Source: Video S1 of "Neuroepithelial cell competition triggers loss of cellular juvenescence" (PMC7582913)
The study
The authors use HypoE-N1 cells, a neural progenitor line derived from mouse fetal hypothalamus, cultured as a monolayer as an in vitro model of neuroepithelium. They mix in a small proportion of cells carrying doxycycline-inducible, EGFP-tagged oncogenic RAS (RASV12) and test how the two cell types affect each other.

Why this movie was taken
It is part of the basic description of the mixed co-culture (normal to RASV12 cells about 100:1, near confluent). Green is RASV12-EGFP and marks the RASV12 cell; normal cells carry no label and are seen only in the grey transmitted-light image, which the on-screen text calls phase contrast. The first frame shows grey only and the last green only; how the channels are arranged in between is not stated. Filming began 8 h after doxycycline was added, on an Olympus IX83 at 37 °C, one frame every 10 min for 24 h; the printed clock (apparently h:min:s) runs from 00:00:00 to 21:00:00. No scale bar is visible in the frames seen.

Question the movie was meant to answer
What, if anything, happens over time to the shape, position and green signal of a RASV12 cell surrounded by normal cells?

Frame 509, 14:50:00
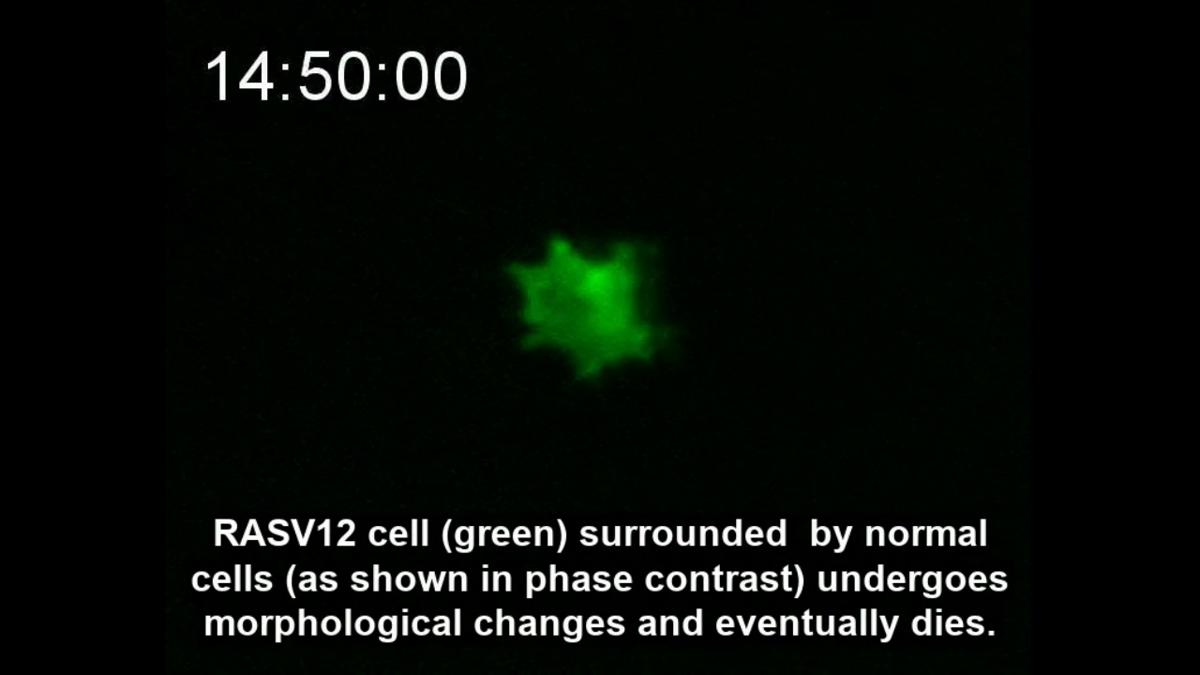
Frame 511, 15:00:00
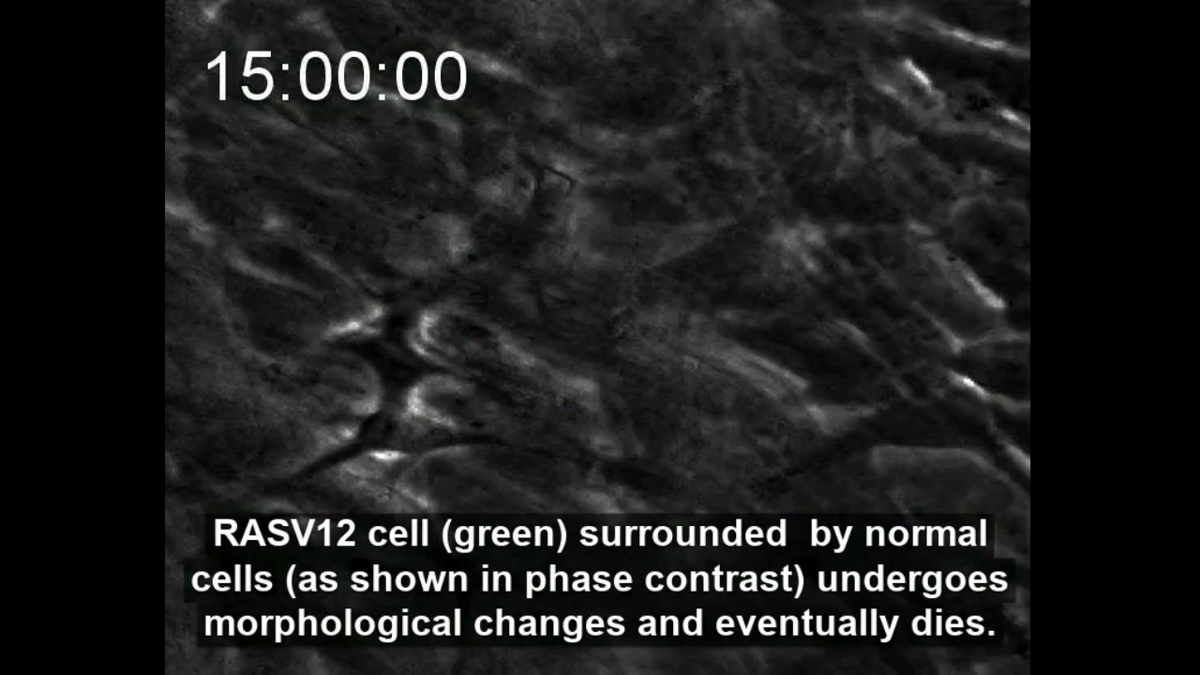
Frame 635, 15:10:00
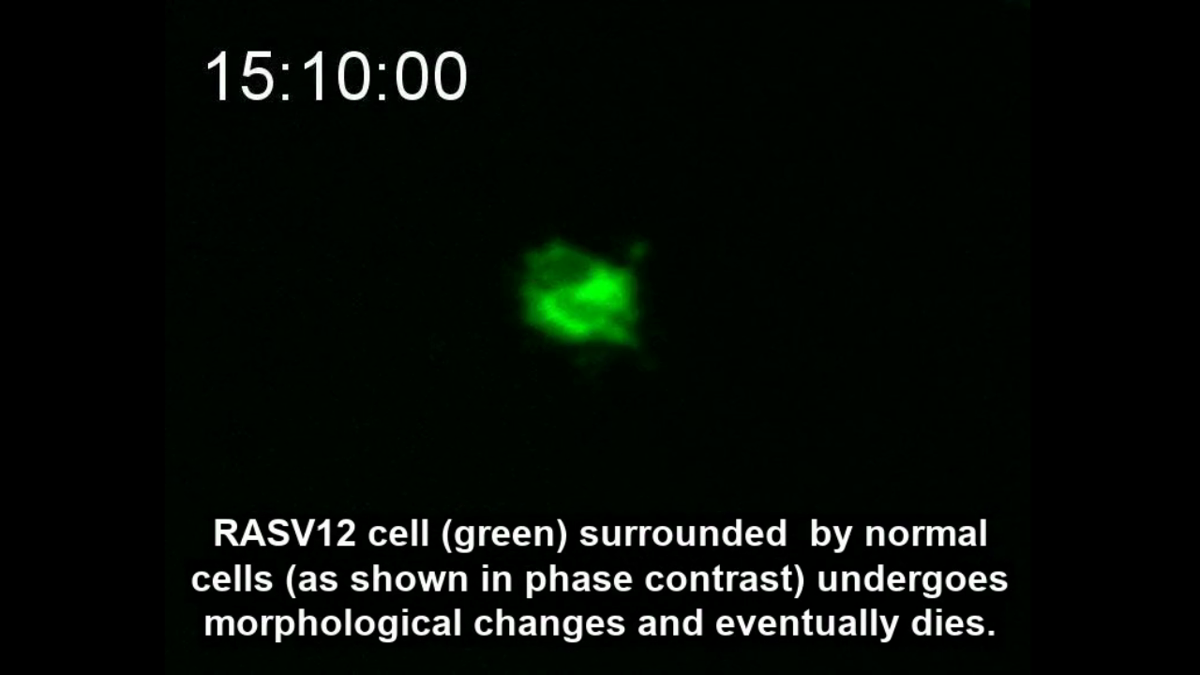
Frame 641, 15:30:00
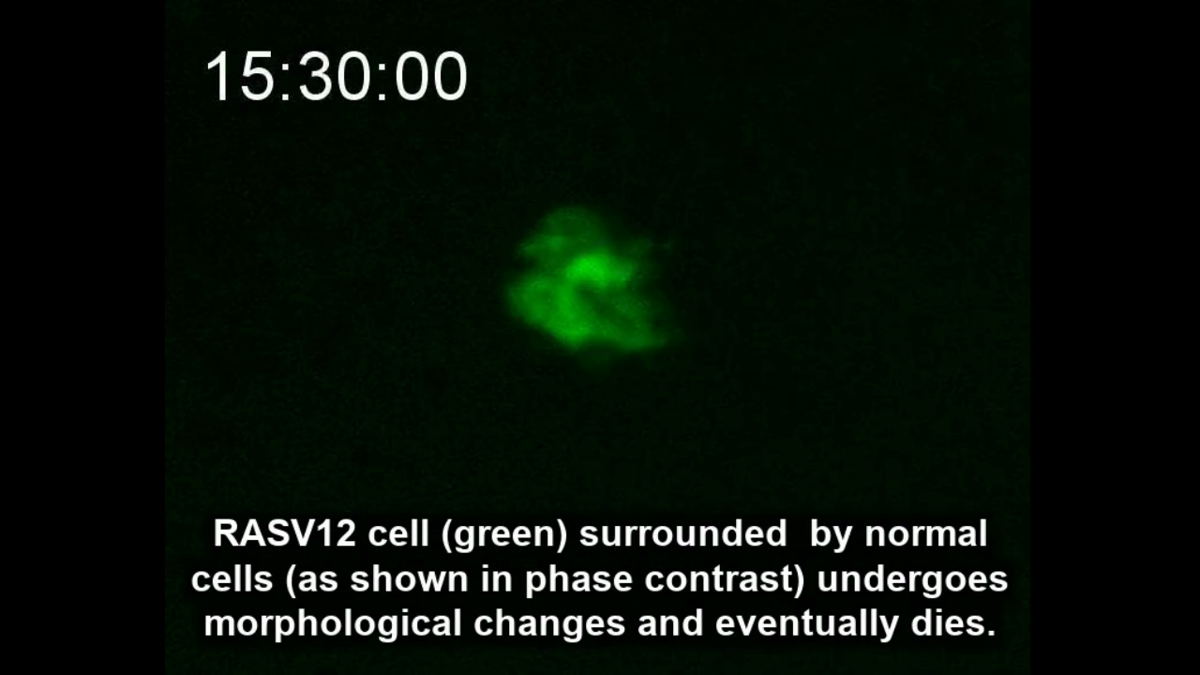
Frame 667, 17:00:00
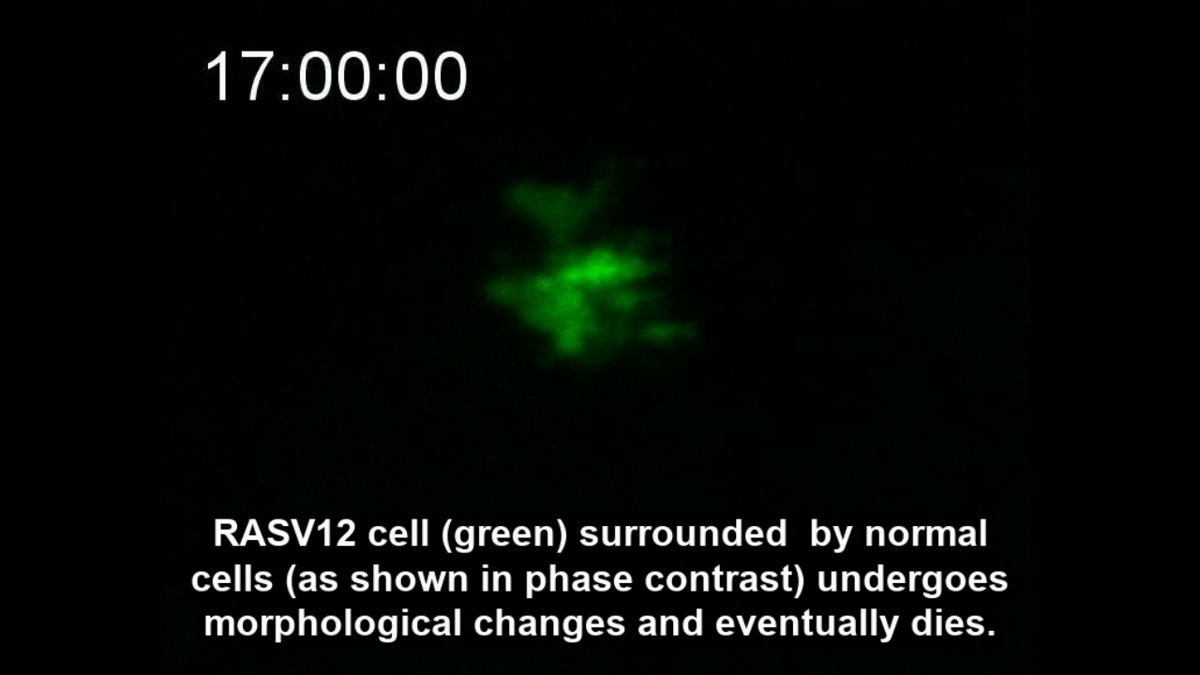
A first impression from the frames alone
One-sided EGFP-RASV12 build-up and flank straightening precede the abrupt contraction by an hour or more. Seen: at 14:00 a dense diagonal fold crosses the body. By 14:50 EGFP-RASV12 is concentrated along one straightened flank while the opposite side keeps sharp spikes. At 15:10 the footprint has dropped by about a quarter, and the brightest patch lies on that same side. Inference: local loss of adhesion, cortical tension, or a neighbour riding over or pressing on that flank may start the collapse there, so the decline would begin before 15:10 and have a direction. The fold is probably thickened membrane, because total signal does not rise at the contraction.

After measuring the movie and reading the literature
Lopsided glow not shown to foretell cell's shrinkage
Before this one cancer-gene cell abruptly shrank, its green signal did become brighter on one side, but it had been at least as lopsided in nine earlier pictures without a collapse, so the lopsidedness is not shown to be a warning sign.

The causal question cannot be tested here: there is one cell, one contraction, no other movie, and no label for neighbours, myosin or death. What can be asked is whether the asymmetry stands out, and whether the collapse starts there.

The movie is coarser than its clock. Most green pictures are shown under two clock readings, so the '14:50' picture is the 14:40 one. The prelude from 14:00 is three pictures and the contracted state is one.

The bright region does move. From 13:10 to 14:40 it drifts about 28 pixels, from the top towards the upper right, and the right half becomes 18% brighter than the left. The cell had been lopsided before: 9 of the 46 pictures before 14:00 are as one-sided or more, up to a ratio of 1.65 against 1.31. Eight of the nine were followed by no fall above about 5%; the ninth by a 17% fall at a change of display background. One-sidedness does not correlate with area change one to five pictures later. Against this reading, all nine date from 5:20 or earlier, when the cell was angular. From 5:50 to 13:50 none of 27 pictures matches, so late asymmetry is locally high.

The flank does not straighten towards the event: it is straightest at 13:50 and less straight at 14:40. It looks clean-cut because a wider dim skirt borders it, present since about 5:00.

The contraction is real: area falls 27 to 31%, against a largest earlier fall of 17%. Retraction is strongest below and lower right, about 100 degrees from the bright side, but this is weak: an 8-pixel shift in certain directions alters or abolishes it. In six earlier, smaller falls the retracting side lay within 45 degrees of the bright side in four, which favours some link, though part may be a mask effect. A bright arm also remains near the old patch at 15:10. By 15:30 the cell covers more area than before, in irregular lobes.

The simplest account is a wandering fold or ruffle present when a whole-cell contraction happened; that it is a fold is inference. Pressure from a neighbour is not excluded, since grey pictures are few.

The paper reports rounding and fragmentation; Fig 1f prints 14:40 but skips the contraction, and Figs 2-6, S1 and S2 show no live sequence. The nearest opened work shows partial adhesion loss driving rounding (PMC10165398). A directional precursor is not supported by this cell, and not ruled out for others.

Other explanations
1. Local tension or adhesion loss at the right flank seeds the collapse (first reader), about 15%. For: late rise to the highest ratio since 5:20; bright arm kept at 15:10; right skirt shrinks from 25.9 to 11 px; bright side and retracting side tend to agree in earlier small falls. Against: at the event they differ by about 100 deg (sensitive to an 8 px shift); flank not straightening; no correlation with later area. Test needed: many cells, myosin and paxillin labels. Not possible here.
2. A neighbour rides over or presses on that flank, about 10%. For: persistent dim skirt beside a sharp edge. Against: I could identify no neighbour edge on that flank in the few grey images, and the skirt predates the event by about 9 h. Needs a neighbour membrane label; not excluded.
3. Display scaling or focus creates it, about 5%. For: background and signal jump between pictures (936 to 1357 about 11:30); the 15:10 image is less sharp with 325 px near saturation. Against: scaling cannot move a patch over successive images.
4. Separate question, the nature of the contraction: transient rounding (for example mitotic) rather than death. It re-expands by the next picture, but into irregular lobes that later fade; not separable without a death reporter.

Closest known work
PMC10165398 (passages opened), nearest: partial loss of adhesion triggers ROCK- and actomyosin-dependent rounding of interphase cells, leaving retraction fibres. Same: local release before whole-cell rounding. Differs: enzymatic detachment, minutes, no RAS or death. Left as new: only a patch drifting for about 90 min before the contraction, in one cell, without shown cause.
PMC7810754 (passages opened): apoptotic MDCK extrusion uses uneven neighbour lamellipodia and discontinuous cables. Differs: actin in neighbours, at caspase rise, no signal inside the loser beforehand.
PMC6548300 (passages opened): normal MDCK neighbours make RasV12 cells round and contractile through EphA2. Differs: fixed images, no one-sided precursor.
PMC5794774, PMC7349681, PMC8087448, PMC11241348, PMC11507850 (listings only): paxillin-plectin-EPLIN; symmetry breaking in extrusion; ROCK1 in apoptotic contraction; macropinocytosis; membrane ruffles.

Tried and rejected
First metrics run printed nothing (caption fell in the mask test); rerun as a check. Global phase correlation of grey images gave zero shift (static caption probably dominated); tile matching gave a median of +11/+15 px over 4.5 h with wide scatter, so drift per picture is small but a stage jump is not measured; bead and fibre remnants near old spikes argue against one. Because of this, direction was retested under 8 px shifts and weakened. A steady clockwise turn of the dipole over 12:50-14:40 was rejected: a similar turn occurs over 9:10-10:20 without contraction. Total signal rejected as a test of membrane conservation: gain varies and the 15:10 image saturates. My earlier '10 of 48' was corrected to 9 of 46 before 14:00. Labels from my scripts can be 10 min early; key ones were checked on the printed clock.

